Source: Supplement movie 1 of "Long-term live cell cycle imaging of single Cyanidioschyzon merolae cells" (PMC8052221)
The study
The authors build a long-term time-lapse system for the unicellular red alga C. merolae, which has no rigid cell wall and is usually studied fixed. Each cell has one nucleus, one mitochondrion and one plastid. Cells sit in static culture on a polymer-bottom dish, in a chamber with controlled temperature, CO2 and light.

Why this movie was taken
It applies the system to a fluorescently tagged protein. The T1 recombinant strain stably expresses β-tubulin fused to superfolder GFP from the APCC promoter (green). Red is chlorophyll autofluorescence, from the plastid. Single-panel confocal view of many cells (100x silicone-oil objective) at 42 °C, 5% CO2 and constant light. Imaging in this experiment began 4 h after seeding, with one image every 15 min; the movie covers 30 h in 121 frames. No clock or scale bar is visible in the frames supplied; cells in liquid culture are about 3 µm across.

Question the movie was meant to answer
Where is the β-tubulin signal in individual living cells, and does its distribution or intensity change over the cell cycle?

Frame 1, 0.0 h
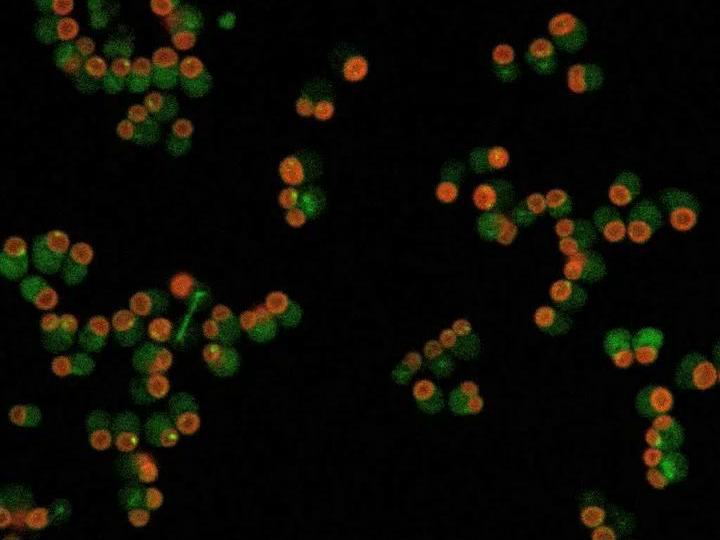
Each *Cyanidioschyzon merolae* cell pairs one chlorophyll-bearing plastid with a cytoplasm that also houses its single nucleus and mitochondrion. Because each organelle is present only once, it must be duplicated and partitioned at every division; earlier work shows the plastid dividing first, then the mitochondrion, then the nucleus and cell. Tubulin builds the mitotic spindle, while in interphase this alga is known to have few conspicuous microtubules. The movie asks when β-tubulin–sfGFP moves from a dispersed pool into such structures, and whether its amount changes. Since the APCC promoter drives the fusion, brightness need not report native tubulin gene activity.

The population is already asynchronous. Most cells have one round plastid beside a cap of diffuse tubulin, consistent with interphase. Others carry two plastids on one undivided cytoplasm, so plastid division has preceded cytokinesis; a few of these also concentrate tubulin in a patch near the plastids, perhaps an early spindle. In one place tubulin forms a straight bar, flared at one end, with a plastid near each end, probably an elongated anaphase spindle. Two adjoining one-plastid cells are unusually tubulin-rich and may be recent sisters, though expression differences could also explain this. Small bright spots at some plastids remain unidentified; they could be tubulin foci or plastid signal.

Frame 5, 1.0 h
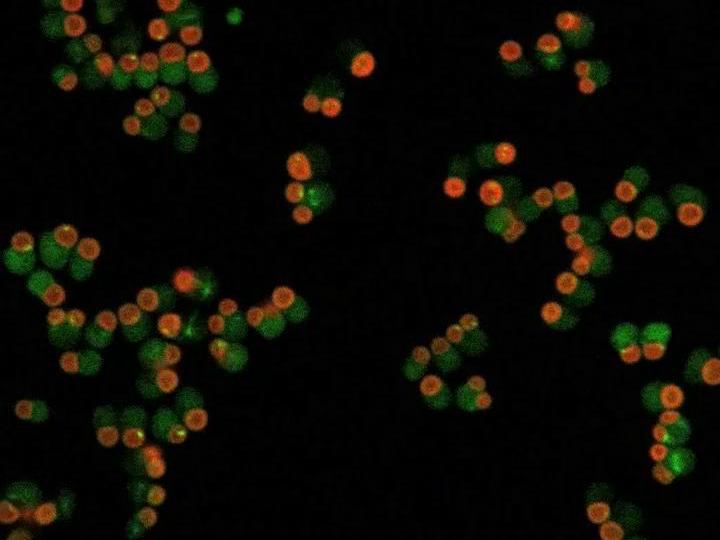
Several cells pass through late mitosis this hour, and their tubulin moves from a dispersed pool into a spindle and back. The first bar persists at 0.25 h, but by 0.5 h it has given way to a star-like tuft in each one-plastid half. This supports the anaphase reading: the central microtubules were lost within about 15 min, and the tufts are probably polar remnants.

In the lower-left cluster, a two-plastid cell with diffuse tubulin forms a bar by 0.5 h, still present at 0.75 h; at 1.0 h it has become two one-plastid cells. An upper-left cell similarly shows a bar around 0.5 h before separating, and another bar has appeared at the top edge. Spindle elongation therefore looks brief.

At upper right, one plastid splits into two while tubulin stays diffuse, so plastid division again precedes any visible spindle. The two bright tubulin patches persist without elongating, suggesting slow early mitosis or a delay. The tubulin-rich pair stays diffuse, so high expression alone does not produce bars.

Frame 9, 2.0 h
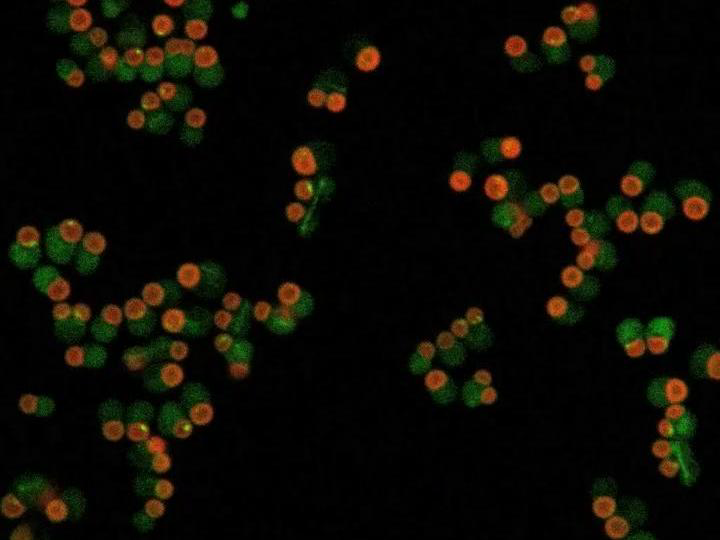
Both cells whose tubulin sat in a bright patch now build elongated spindles, so the patches were probably early mitotic spindles and my suggested delay was a slow assembly phase before a fast one. In the upper-central cell, the patch stretches slightly by 1.25 h, becomes a straight bar by 1.5 h and lengthens through 2.0 h, when the cytoplasm is drawn out along it with tubulin flared at both ends. That is anaphase-like, probably pushing the two chromosome sets apart as the cell begins to divide. The lower-right cell keeps its patch until about 1.5 h, then reaches a long bar by 2.0 h. A fainter bar also appears in a two-plastid cell near the top centre.

The star-like tufts in the earlier sister pair fade by about 1.5 h and their tubulin is diffuse by 2.0 h, so polar microtubules outlast the central spindle. Meanwhile several two-plastid cells at right keep diffuse tubulin all hour: plastid division alone does not trigger spindle assembly promptly.

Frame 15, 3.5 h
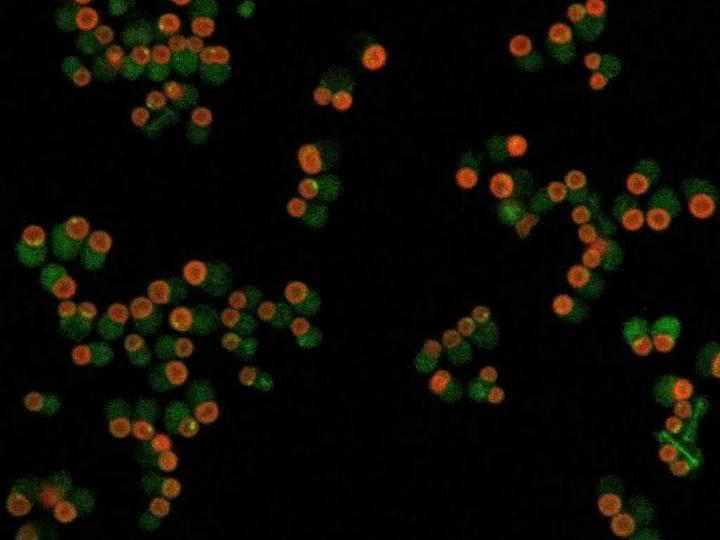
Several cells finish mitosis and cleave, and their daughters return tubulin to a mostly dispersed pool. In the upper-central cell, the central bar gives way to two tufts by 2.25 h, and the halves become one-plastid cells whose tufts fade unevenly. Several pairs in the left-central cluster also separate. One is still joined by a thin tubulin-containing neck around 3.0 h, so cytokinesis probably stretches the last link before the daughters round up.

The lower-right cell fails to divide on this schedule. Its bar shortens by about a third at 2.25 h, regrows from 2.75 h and swings across the cell, so that by 3.5 h one end pokes out between the two plastids. It then spans nearly three plastid diameters. A spindle can therefore recoil, regrow and lose its alignment with the plastids, and my earlier "brief" elongation is not universal. Its upper neighbour builds a bar by 3.25 h and is already drawing apart. The faint top-centre bar has vanished without division, so it may not have been a spindle. New bars form in two-plastid cells at upper left and upper right.

At upper left, one paired plastid resolves into two and another lengthens while tubulin stays diffuse, again placing plastid division before visible spindle assembly.

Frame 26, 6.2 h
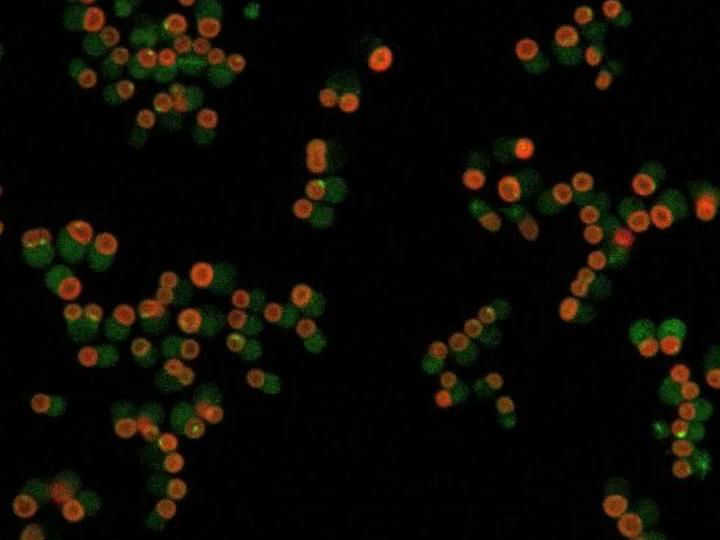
More cells complete mitosis, while others only duplicate their plastids. The clearest sequence is in the right-central cell: its tubulin stays a compact patch through about 5.2 h, stretches into a bar between two plastids by 5.5-5.8 h, and by 6.2 h the halves are one-plastid cells. This supports slow spindle assembly followed by fast elongation.

The lower-right cell divides abnormally. Its tilted bar spans about three plastid diameters at 3.8 h, with one pole pushed out past the row of plastids, and gives way to two tufts between 4.8 and 5.0 h. The outer tuft is left in a small tubulin-rich body with no visible plastid, while both plastids appear to stay with the other half. The misaligned spindle probably drove one chromosome set into a plastid-less fragment, although DNA is unlabelled and a plastid out of focus cannot be excluded.

Plastid division is more gradual. In the left-central cluster, a plastid elongates by 4.5 h, is dumbbell-shaped at 5.0 h and nearly resolved at 6.2 h, with tubulin diffuse throughout. The upper-central cell's plastid remains joined at a waist, so constriction rates differ. At upper left, a long-waiting two-plastid cell brightens slightly, then forms a bar by 6.2 h. Other two-plastid cells remain diffuse, consistent with a separate, later control of mitotic entry.

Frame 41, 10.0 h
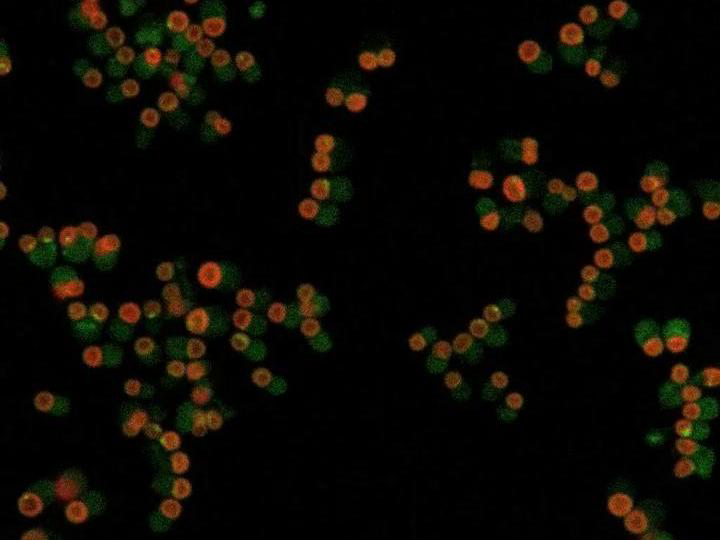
Plastid division dominates this interval, while few cells show a distinct spindle. The top-centre cell's single plastid lengthens around 7.5-8.0 h and has become two by about 9.8 h. In the right-hand cluster, several plastids elongate, pinch and resolve into pairs, mostly between 8.0 and 9.5 h. Tubulin stays largely diffuse throughout, consistent with a plastid-division ring doing this work without a conspicuous microtubule array. The upper-central plastid, already waisted at 6.2 h, needs until roughly 8.5 h to resolve, so constriction can take hours.

In other work on this alga, blocking only the last scission of the plastid still let nuclei divide, though cytokinesis was held up (PMC4206486), so full plastid separation is not itself the gate to mitosis. Here, completed division is not sufficient either: several two-plastid cells keep diffuse tubulin for hours. One at left gathers tubulin into a patch beside its plastids from about 8.8 h, perhaps an early spindle, and one at the lower edge of the upper-left cluster forms a bar at 8.5-8.8 h and has separated by about 9.2 h.

The bar seen at upper left at 6.2 h is gone. The right-central tufts fade, but the plastid-less body at lower right stays tubulin-bright, and the partner it left behind still has two plastids, now under one tubulin cap. The tubulin-rich neighbours still have one plastid each, so abundant fusion protein does not hasten division.

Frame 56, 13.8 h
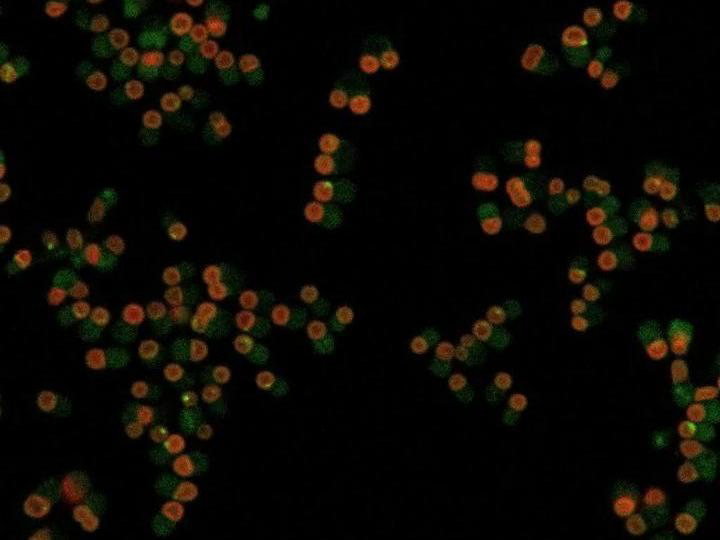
The population now advances at both stages: several long-waiting two-plastid cells enter mitosis while large one-plastid cells split their plastids. At left, the weak tubulin concentration at 10.0 h proves to have been an early spindle: it becomes a bar between the plastids by 10.5 h, is largely lost by 11.2 h, and leaves two one-plastid cells. Just above, two-plastid cells show bars by about 12.0 h, one long at 13.0 h, and have separated by 13.8 h. The right-hand cluster also shows a bar at 13.0 h that is gone by 13.8 h. These fit rapid elongation and disassembly.

In the left-central cluster, two large plastids lengthen from about 10.5 h and become two-lobed by 13.8 h, with tubulin still diffuse. Enlargement before constriction probably reflects growth toward division. Several top-centre cells keep two plastids and no spindle, so mitotic entry remains separately timed. Persistent bright points beside some plastids never elongate, arguing against their being early spindles.

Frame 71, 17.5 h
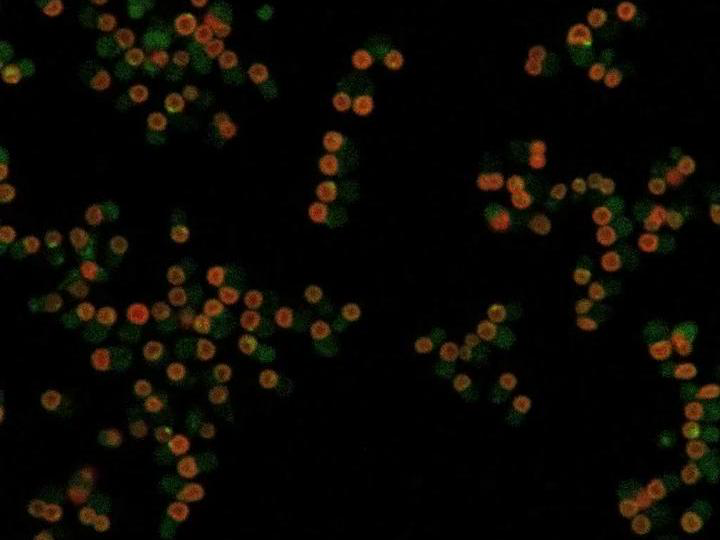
Three cells complete mitosis, each passing through the same tubulin sequence at its own time. In the lower part of the left-hand clusters, a tubulin patch at 13.8 h becomes a bar by 14.5 h and a long, thin one at 15.0 h; by 15.5 h the bar is gone and the plastids belong to separate bodies. At right, below the tubulin-rich pair, a two-plastid cell forms a bar at 14.0 h, stretches at 14.2 h and has split by 14.5 h. At far left, a tubulin-rich two-plastid cell waits, stretches by 16.2 h, spans its separating plastids with a straight bar at 17.0 h, and has divided by 17.5 h, leaving tubulin at the far end of one daughter. The spindle probably elongates to separate the chromosomes, then its central microtubules disassemble.

Plastid division continues without visible tubulin arrays: the two-lobed plastids in the left-central cluster resolve into pairs, as do two at lower left. The long-paired plastids at top centre are different. From about 16.2 h tubulin gathers into a brighter patch between them as they move about a fifth farther apart, so an early spindle may already be forming there. Most cells show neither transition, so tubulin reorganisation remains confined to mitosis.

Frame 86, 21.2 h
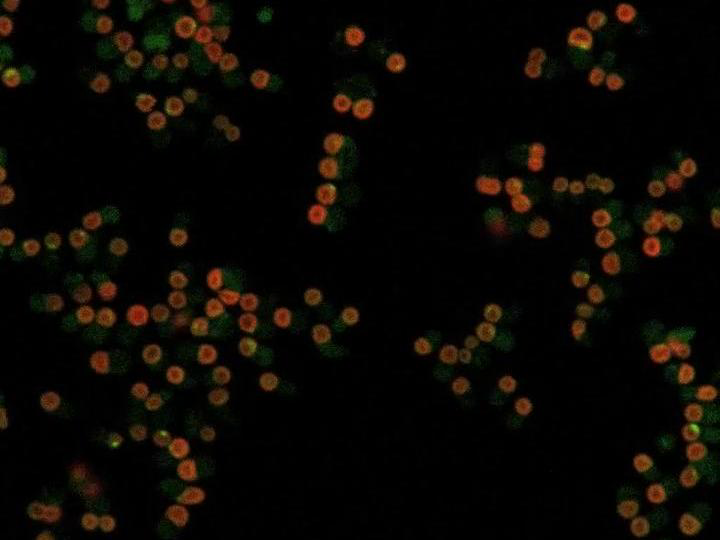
The top-centre cell finally completes mitosis after hours with two plastids. At 18.0 h its tubulin patch has weakened and the plastids have sprung back to their earlier spacing, as though a first stretch had relaxed. By 18.2 h tubulin forms a band that becomes a thin, straight bar over the widely spaced plastids at 18.5-19.0 h. By 19.2 h the bar is lost, leaving a tuft on each side, and the right-hand one lasts longer. This was probably an anaphase spindle whose central microtubules disassembled before its polar remnants. The left daughter swings away at 19.8-20.0 h and keeps shifting, so the two are already separate.

At left, the daughter with tubulin at its far end returns to a diffuse pool and shifts beside its neighbours. The two-plastid cell just below top centre still waits without a bar, as do others, so mitotic entry is now sparse. Diffuse tubulin signal is about a third below its starting level while chlorophyll has fallen by about a fifth, so bleaching or focus could explain this as readily as a lower fusion-protein level.

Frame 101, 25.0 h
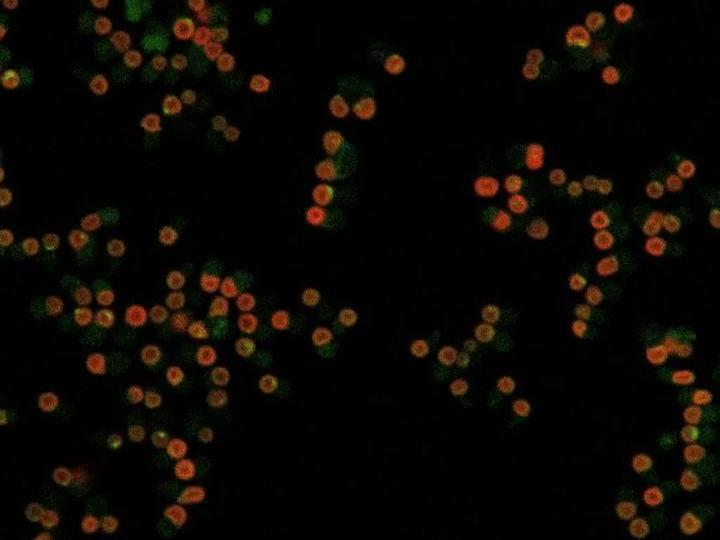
One more long-waiting cell completes mitosis, in the central part of the left-hand cluster. Its two plastids share a diffuse tubulin cap at 21.2 h. A thin, straight bar spans them at 22.0 h and is longer and fainter at 22.5 h; by 23.0 h it is gone, and each plastid has its own tubulin cap. This fits anaphase elongation followed by spindle disassembly, with tubulin returning to a dispersed pool within about an hour. Just below it, another two-plastid cell has drawn its tubulin into a compact patch by about 24.2 h, perhaps an early spindle.

The two-plastid cells just below top centre still have no bar between their plastids. The lower one shows a faint curved line in its shared cap at 25.0 h, perhaps early microtubules or just the cell edge. At right, plastids that look long keep their shape, become rounder or flip between long and round within 15 min, so these cells are probably rolling rather than dividing their plastids.

The free daughter of the earlier top-centre division keeps moving about until it is last seen at 24.0 h, while its sister stays. Its loss looks like detachment, though death cannot be excluded.

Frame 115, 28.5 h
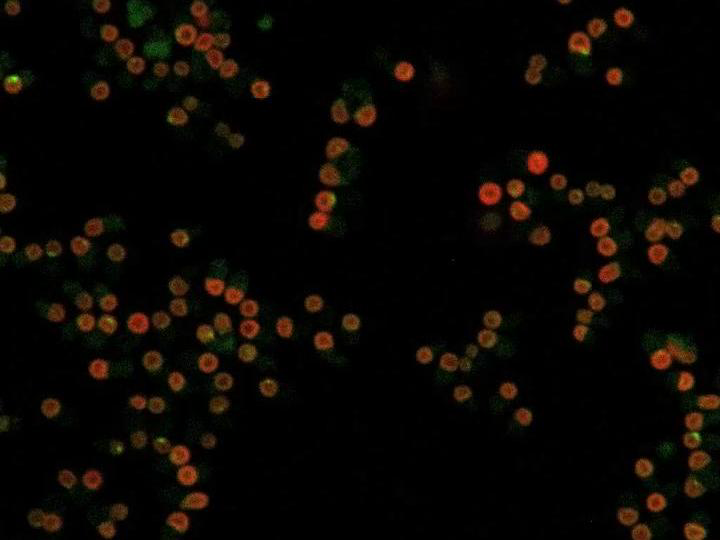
One two-plastid cell in the central left-hand cluster goes through spindle elongation, then recoils without dividing. Its compact tubulin patch at 25.0 h becomes a streak by 25.5 h, then a thin bar that lengthens to about three plastid diameters by 26.5 h and reaches beyond both plastids. So the spindle can extend alongside the plastids instead of simply between them, and earlier "plastid-to-plastid" bars don't define where its poles lie. From 27.0 h the middle is lost and tubulin sits at the two far ends, probably as central microtubules disassemble, while each plastid is drawn out toward its end. At 28.0 h the two tubulin tufts and the plastids have come back toward each other, and by 28.2-28.5 h a single diffuse patch lies beside both plastids. The halves probably failed to cleave and rejoined as one cell, although adjacent sisters rounding up together cannot be excluded without a membrane marker.

The cells just below top centre still wait; the faint curved line never becomes a bar, favouring the cell edge. At right, one plastid blurs and dims while one at lower left sharpens, fitting cells leaving or entering the focal plane more than chlorophyll changes.

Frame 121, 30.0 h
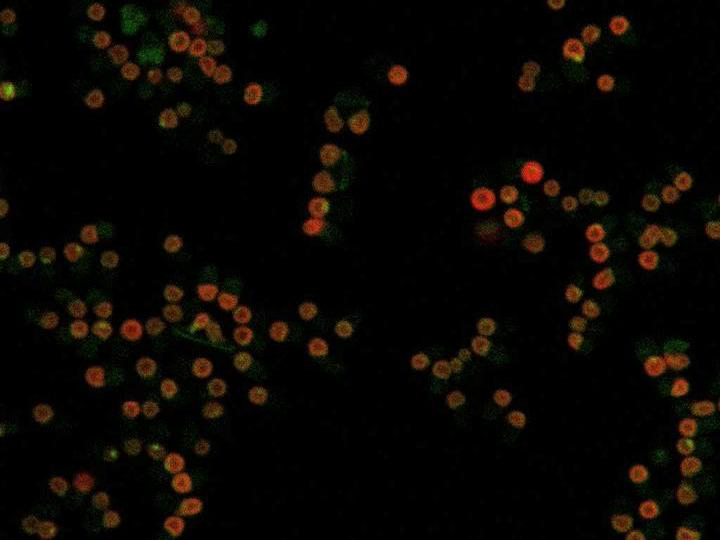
The central left-hand cell that recoiled now builds a second spindle as the movie ends. Beside its closely spaced plastids, the rejoined tubulin patch sharpens into a streak by 28.8 h and a thin bar by 29.0 h. By 30.0 h the bar has grown from about two to about three plastid diameters, tilts and reaches well past both plastids, so its poles need not sit at them. No central loss or division is visible yet.

This is the same plastid pair whose first bar vanished by 28.0 h; it can be followed from frame to frame through the recoil. Failed cytokinesis followed by a new round of spindle assembly is therefore the likeliest reading, and the lower-right cell's early spindle also shortened and regrew. An overlapping cell at another depth remains possible, and without a DNA label it is unknown whether the chromosomes had separated the first time.

The two-plastid cells just below top centre still wait with diffuse tubulin. At far right, one plastid and its cap swing into a new orientation, probably the cell rolling rather than dividing.

Across the movie, then, tubulin is mostly dispersed and reorganises clearly only around mitosis; a cell-cycle change in its total amount remains unproven.

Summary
*C. merolae* divides its single plastid first, then builds a spindle and cleaves. The asynchronous population showed these steps in different cells throughout the 30 h. Plastids lengthened, pinched and resolved into pairs over hours, mainly around 8-9.5 h and 13.8-17.5 h, while β-tubulin stayed diffuse. The number of plastids in view rose by about half by 17.5 h and then levelled off. Some two-plastid cells later gathered tubulin into a patch beside the plastids, probably an early spindle, which stretched into a straight bar. Bars usually disappeared within about an hour, leaving polar tufts or patches in some daughters, and tubulin dispersed as the daughters separated. The clearest sequences ran at 1.25-2.5 h, 5.2-6.2 h, 13.8-15.5 h, 18.0-19.5 h and 22.0-23.0 h. Two cells departed from this. The lower-right cell's spindle shortened, regrew and tilted, and near 5 h left a plastid-less, tubulin-bright body beside a cell that kept both plastids. A left-central cell elongated a spindle, lost its middle at 27 h, recoiled, and was elongating a second one at 30.0 h. Mitosis was frequent early and sparse after about 17.5 h, while diffuse tubulin signal fell by about 40% and chlorophyll by about 20%.

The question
The movie answers location clearly and intensity only partly. β-Tubulin is dispersed through the cytoplasm outside the plastid in one-plastid cells and in most two-plastid cells. It becomes a patch, then a bar, then sometimes polar tufts, around division: bars show at 0.0, 3.5 and 30.0 h, the full sequence at 13.8-15.5 h. Their spindle identity is inferred, since neither DNA nor kinetochores are labelled.

Local intensity rises in the spindle, and one cell brightened by roughly 15% before its bar formed by 6.2 h. Whether total tubulin rises is unproven: redistribution, focus, expression differences and probable bleaching confound it, and the APCC promoter need not mimic native regulation.

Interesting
1. Plastid division and mitosis can separate widely. The cell just below top centre has two plastids at 0.0 h and still shows no spindle at 30.0 h, although its plastids enlarge. A later checkpoint, or arrest caused by imaging or culture, could explain this. I am fairly sure of the delay, not its cause. Varying light dose and adding DNA and S/M-phase reporters would test it.

2. Spindles can recoil and start again. The lower-right bar shortened by a third at 2.25 h before regrowing, and the left-central cell built two bars about three hours apart with the same plastid pair. Bars also reach well past both plastids (26.5 and 30.0 h), so poles may be positioned independently of plastids. Failed cytokinesis is likely in the left-central cell; I am moderately sure, since overlap in depth could mislead. Z-stacks with membrane, pole and chromosome markers, imaged every minute, would test it.

3. Division can leave a plastid behind. At lower right, one pole of the tilted spindle pushed out past the plastids, and the body it left stayed tubulin-bright and without visible chlorophyll from about 5 h to the end, while its partner kept two plastids. A few similar bodies at upper left, one present from 0.0 to 30.0 h, may have the same origin or be debris. I am fairly sure of the lower-right sequence, not of what the fragment inherited. DNA and viability dyes with z-stacks would show whether it holds a nucleus.

